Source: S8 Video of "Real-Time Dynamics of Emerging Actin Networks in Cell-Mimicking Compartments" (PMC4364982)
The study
The authors confine purified rabbit skeletal muscle actin (no cells) in flat, flow-free microfluidic chambers of about cell size, connected to a supply channel by a narrow passage, so that molecules enter and leave only by diffusion. They add and then remove different agents known to act on actin filaments, and film how the filaments are organised.

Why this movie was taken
It is one of the tests of filament length. Filaments (3 µM actin) were shortened to an average of about 1 µm with gelsolin, a severing and capping protein; parallel movies use long filaments. Here the added agent is the crowding polymer PEG (molecular weight 8000, 5% w/v), which acts through depletion interactions. About one actin in eleven carries the dye Atto488, so brightness (greyscale, epifluorescence) reports the local amount of actin. One circular chamber, 0.5 µm high and about 20 µm wide, is shown from above. Playback is 333x real time; the frame interval is not stated. Scale bar 2 µm.

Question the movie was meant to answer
How does the distribution of short actin filaments in the chamber change, if at all, after PEG is added, and where?

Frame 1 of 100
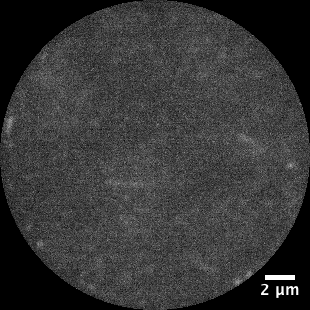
The system is a thin solution of short actin filaments, with no cells, motors or crosslinking proteins. Gelsolin has severed the filaments to about 1 µm and stays on their barbed ends, which limits regrowth. At 3 µM actin, I estimate several hundred filaments here, too dilute to align spontaneously. The chamber is only half as high as a filament is long, so they must lie nearly flat, but can still diffuse and rotate in the plane.

The experiment tests what PEG does as it diffuses in. PEG does not need to bind actin: its coils are excluded from a thin layer around each filament and along each wall. When two filaments lie side by side, or one lies along a wall, these layers overlap and the PEG gains free volume, which pushes the surfaces together. Longer contacts give stronger attraction, so length should matter.

At present most of the actin is dispersed, giving a nearly even, weak Atto488 signal without a network. A few faint streaks 2–3 µm long in the interior, and small brighter patches at the side wall, hold more actin. They may be longer filaments from the length distribution, or the first small bundles; one frame cannot tell, nor show whether PEG has arrived.

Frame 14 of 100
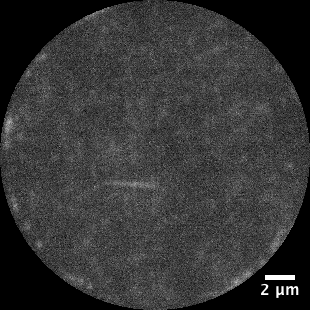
The short filaments are starting to collect along the side wall. The patch at the lower right has spread into an interrupted arc several micrometres long, the one on the left has lengthened along the wall, and fainter stretches have appeared elsewhere on the rim. This suggests that PEG is now present and depletion is holding filaments against the wall. Bending costs little: I estimate well under 0.1 kT for a 1 µm filament on a 10 µm radius. The corners with floor and ceiling should hold best, since two exclusion layers overlap there.

Most actin is still dispersed. Most interior streaks come and go, as expected for freely diffusing filaments or weak, brief contacts. One stays in place, tilting only slightly, and is now brighter and about 3.5 µm long. It is probably a small bundle held on the floor or ceiling that has gained filaments, since gelsolin caps should limit growth by polymerisation.

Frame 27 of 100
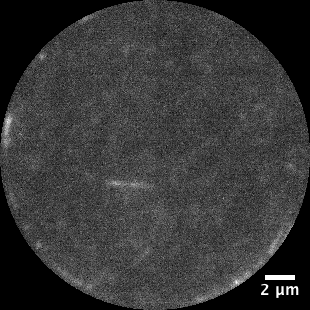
Short filaments keep gathering at the side wall, mostly where some actin already lay. The left patch becomes brighter and sharper, the lower-right arc reaches further round the bottom of the rim, and a faint stretch on the lower-left wall fills in steadily to become a third main patch. This fits depletion: a filament landing beside others at the wall can overlap the exclusion layers of both, so existing deposits probably capture newcomers best. The hold is still weak in places, because a smaller patch just below the left one strengthened and then largely faded. With 1 µm contacts, filaments can probably still detach or slide along the wall.

The interior bundle has stayed in place and gained filaments: it is about half again as bright as at frame 14 but has not clearly lengthened, at about 3 µm. It rocks by a few degrees, and its brightest part shifts along it, so it is probably loosely held, with filaments sliding or exchanging. Other interior streaks, including a faint one now near the bottom, have not lasted. Most actin remains dispersed, and no interior network has formed.

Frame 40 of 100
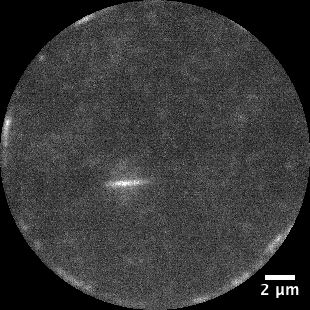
The interior bundle is gaining filaments from solution and thickening. It becomes about twice as bright, mostly in the last three or four frames, while staying about 3 µm long. This fits depletion, which favours the greatest overlap between filaments (PMC8376200): a 1 µm filament lying alongside the bundle overlaps exclusion layers along its whole length, but one added at the tip overlaps only partly. Refocusing could explain little of it in so shallow a chamber.

The bundle still rocks a few degrees both ways around a fixed position, so it is probably held at one spot on the floor or ceiling. A faint haze of actin reaches about 1 µm to either side of its middle, roughly one filament length, and strengthens together with the bundle. It is unlikely to be only glare: at 1 µm from the axis it has about a fifth of the bundle's own brightness, several times more than around a bundle of similar length in the parallel PEG movie of short filaments. I suspect filaments loosely caught there, swinging before they align.

At the side wall, the upper-left patch has strengthened and lengthened, and the lower-left one is a little brighter. The lower-right arc remains patchy. Most actin is still dispersed.

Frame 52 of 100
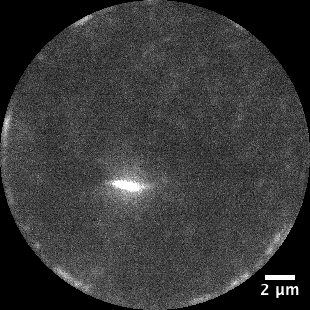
The interior bundle keeps capturing short filaments and is changing from a thin rod into a thicker spindle, widest in the middle and tapered at both ends. It brightens steadily, yet its full length stays near 3 µm, so filaments are adding mainly to its sides. Much of the core now saturates the display, which exaggerates its width. Similar spindles, called tactoids, form elsewhere when filaments attract one another, including crosslinked actin (discussed in PMC11322001): filaments slide together, reducing exposed surface while staying aligned. That may be happening here.

Early in the interval, within a single frame, the bundle swings about 10°, then holds that angle. Its growing contact with floor or ceiling probably adds enough depletion attraction and drag to stop the rocking.

The surrounding haze brightens with the core and is fairly round. Some of it must be glare from the bright core, but filaments loosely caught around the bundle probably supply much of it.

At the wall, the lower-left patch keeps growing while the other deposits change little. Most actin is still dispersed. The interior bundle is now the fastest-growing structure.

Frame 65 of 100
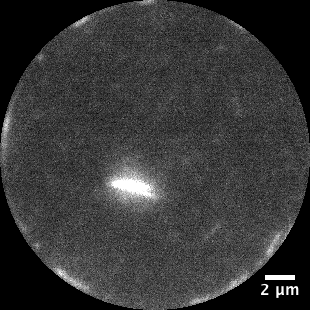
The interior bundle is still taking up short filaments, but now unevenly: it thickens, and most of the gain in length is toward the lower right. Its saturated core lengthens from about 2.4 to 3.1 µm, whereas its full length rises less, so filaments are probably filling in a tip that was already there. That end has also turned downward while the other stays nearly fixed, leaving the bundle slightly bent. A fluid tactoid should relax to a straight, symmetric spindle, so this weakens my earlier comparison; sliding may be slow, or newcomers may have joined at an angle.

The wall probably captures a small bundle or long filament whole. Midway a streak lies with one end touching the left tip of the interior bundle; next a streak of similar length lies free near the lower-left wall, its end at the patch there. One frame later it is gone, and that patch brightens in a single step by about a quarter and stays brighter. The docking itself is not caught, and the gain exceeds what the streak seemed to carry, so other filaments may have joined too. Other streaks soon vanish, and none visibly merges with the bundle. One toward the lower-right wall stays within about a micrometre while turning, and may be a second, weakly held bundle.

Dispersed actin still fills most of the chamber.

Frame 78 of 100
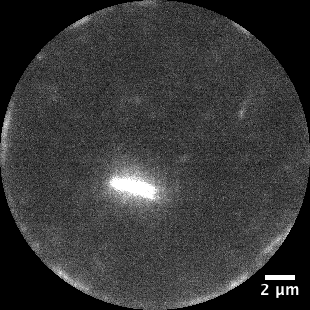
The interior bundle keeps adding short filaments to its sides and stays a little over 3 µm long. The new actin goes largely to the lower-right half, where the narrow, downturned tip fills out into a broader end, so the bundle looks more rod-like than spindle-shaped. In the second half of the interval this end is forked into two tips about 0.4 µm apart, and the fork is still there at the end of the interval, while the other end shows no such split. That suggests two sub-bundles side by side, with filaments docking alongside and packing in without fully relaxing into a tactoid, though display saturation hides the inner structure. Forked bundles of short actin also occur in the parallel PEG movie. The bundle's position and angle barely change, which fits a firm hold on floor or ceiling.

The streak I took for a second held bundle does not stay. Similar faint streaks appear at changing angles near the right wall, perhaps one drifting object, and none visibly joins the bundle or the wall.

The wall deposits fluctuate without clear net gain. The dispersed actin has thinned: away from the bundle its signal is about an eighth lower than at the start, while the signal of the whole chamber has hardly changed. So actin has mainly moved from solution into the bundle and the wall patches rather than bleached. Most is still dispersed, so supply is probably not yet limiting growth.

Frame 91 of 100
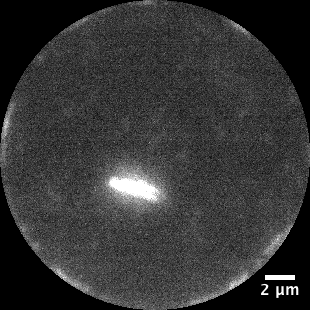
The interior bundle is still the only lasting structure away from the wall, but its visible growth has slowed. Its core lengthens by only about 0.1 µm over the interval, and its lower-right end stays forked. The surrounding haze looks slightly stronger at most, so short filaments may still be joining its sides, where display saturation hides any gain. Slower growth could mean that few filaments dock well on the ends, that attachment and detachment are nearing balance, or that the dispersed pool, still thinning, supplies fewer newcomers. The bundle's fixed position and angle again fit a firm hold on floor or ceiling.

The faint streak near the right wall turns, drifts inward and fades from view without reaching the bundle. It was probably a long filament or small, loose bundle free to diffuse, so nearby material is not necessarily captured.

At the wall, the lower-right arc and its two main patches hold steady, while the upper-left and left patches dim by about a tenth. Some of that may be bleaching, since the signal of the whole chamber now dips by a few per cent too; the rest would fit weak, reversible holding. Dispersed actin still fills the chamber.

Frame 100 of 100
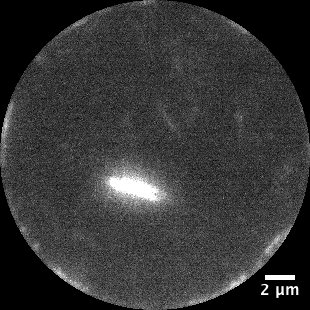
The interior bundle picks up growth again and ends the movie still held in place. Its saturated core lengthens by about 0.4 µm, at both ends but more at the lower right, to between 3.5 and 4 µm. The haze around it also strengthens slightly, so short filaments are probably still joining its sides as well, hidden by display saturation. The fork at the lower-right end is still visible in the last frames. The bundle has not reached a steady state.

Several faint, thin streaks of 2–3 µm appear in the upper half and shift between frames, and none visibly joins the bundle. Some are curved, which favours single long filaments that escaped shortening over the stiff small bundles I also considered earlier. They remain mobile even with PEG presumably present, so depletion does not hold every filament.

At the wall, the deposits change little. Overall, short filaments have collected in patches along the side wall and in one compact interior bundle, the dispersed pool has thinned by nearly a fifth in signal, and no network forms. Many filaments stay dispersed, probably because their short contacts make attachment weak unless several neighbours hold them together.

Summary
Short, gelsolin-capped actin filaments gather by adsorption and side-by-side packing, probably driven by PEG depletion: polymer excluded from filament and wall surfaces gains room when those surfaces meet. Times are frame numbers because the frame interval is not given, and PEG arrival is unseen.

At frame 1, actin is nearly evenly dispersed, with faint wall patches and a weak interior streak. By frames 14–27, filaments collect along the side wall, and that streak stays where it was and brightens. From about frame 37 to 52, the streak becomes a bright, spindle-like bundle, probably held on floor or ceiling, while wall patches also strengthen. At frames 60–61 the lower-left wall patch brightens in one step as a nearby streak disappears, probably by docking. From 52 to 78, the bundle thickens and its lower-right end fills out and forks. Growth slows until about frame 91, then the core lengthens again to between 3.5 and 4 µm at frame 100. Total wall signal changes little after about frame 65. The dispersed signal falls slowly throughout, by about 18%. No network forms, and much actin stays dispersed.

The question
Yes, the distribution changes in two places. Short filaments build up along the side wall, in discontinuous patches (mostly frames 1–65, persisting to 100), and in one compact interior bundle (clear by 52, larger at 78 and 100). Elsewhere the dispersed actin becomes thinner, with only passing faint streaks, and no connected network appears. The signal of the whole chamber stays nearly constant until about frame 80, so actin has mainly been redistributed; a later dip of a few per cent may include bleaching.

The movie shows where actin gathers clearly, but answers the question of PEG's effect only partly. PEG entry is not marked, some wall patches and the faint streak already exist at frame 1, and there is one chamber. Parallel movies of the study help: wall patches and compact bundles of short actin made with PEG dissolve back into dispersed filaments when PEG is removed, and long filaments with PEG build a polygonal network instead. Display saturation also hides how much actin the bundle holds.

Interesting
1. The bundle grew where a faint streak already lay at frame 1, and no second one lasted, although a parallel PEG chamber held several. Starting a bundle may be harder than growing one, so a long filament or surface defect could act as seed. The location is clear, the cause a guess. Adding sparse, differently labelled long filaments, or repeating in many chambers, would test this.

2. The bundle thickened far more than it lengthened, and its lower-right end forked from about frame 72 and was still forked at the end. Short filaments may dock sideways as sub-bundles without sliding into a relaxed tactoid. Forked bundles in the parallel PEG chamber suggest this is not a peculiarity of one bundle. I am moderately sure of the shape, less of the mechanism. Unsaturated super-resolution imaging and photobleaching of half the bundle would show packing and exchange.

3. A haze about one filament length wide surrounds the bundle. While the core was still unsaturated, it was several times stronger, relative to the bundle, than around a similar bundle in the parallel chamber. It may be short filaments caught by part of their length, a loose intermediate before alignment; a difference in focus is the main alternative. I estimate only about 0.75 mm of total filament in the chamber, too little to pack densely across the bundle's apparent width, so loose filaments and glare probably widen it. Sparse single-filament labelling, or imaging polarised fluorescence, would show whether filaments in the haze are attached and unaligned.

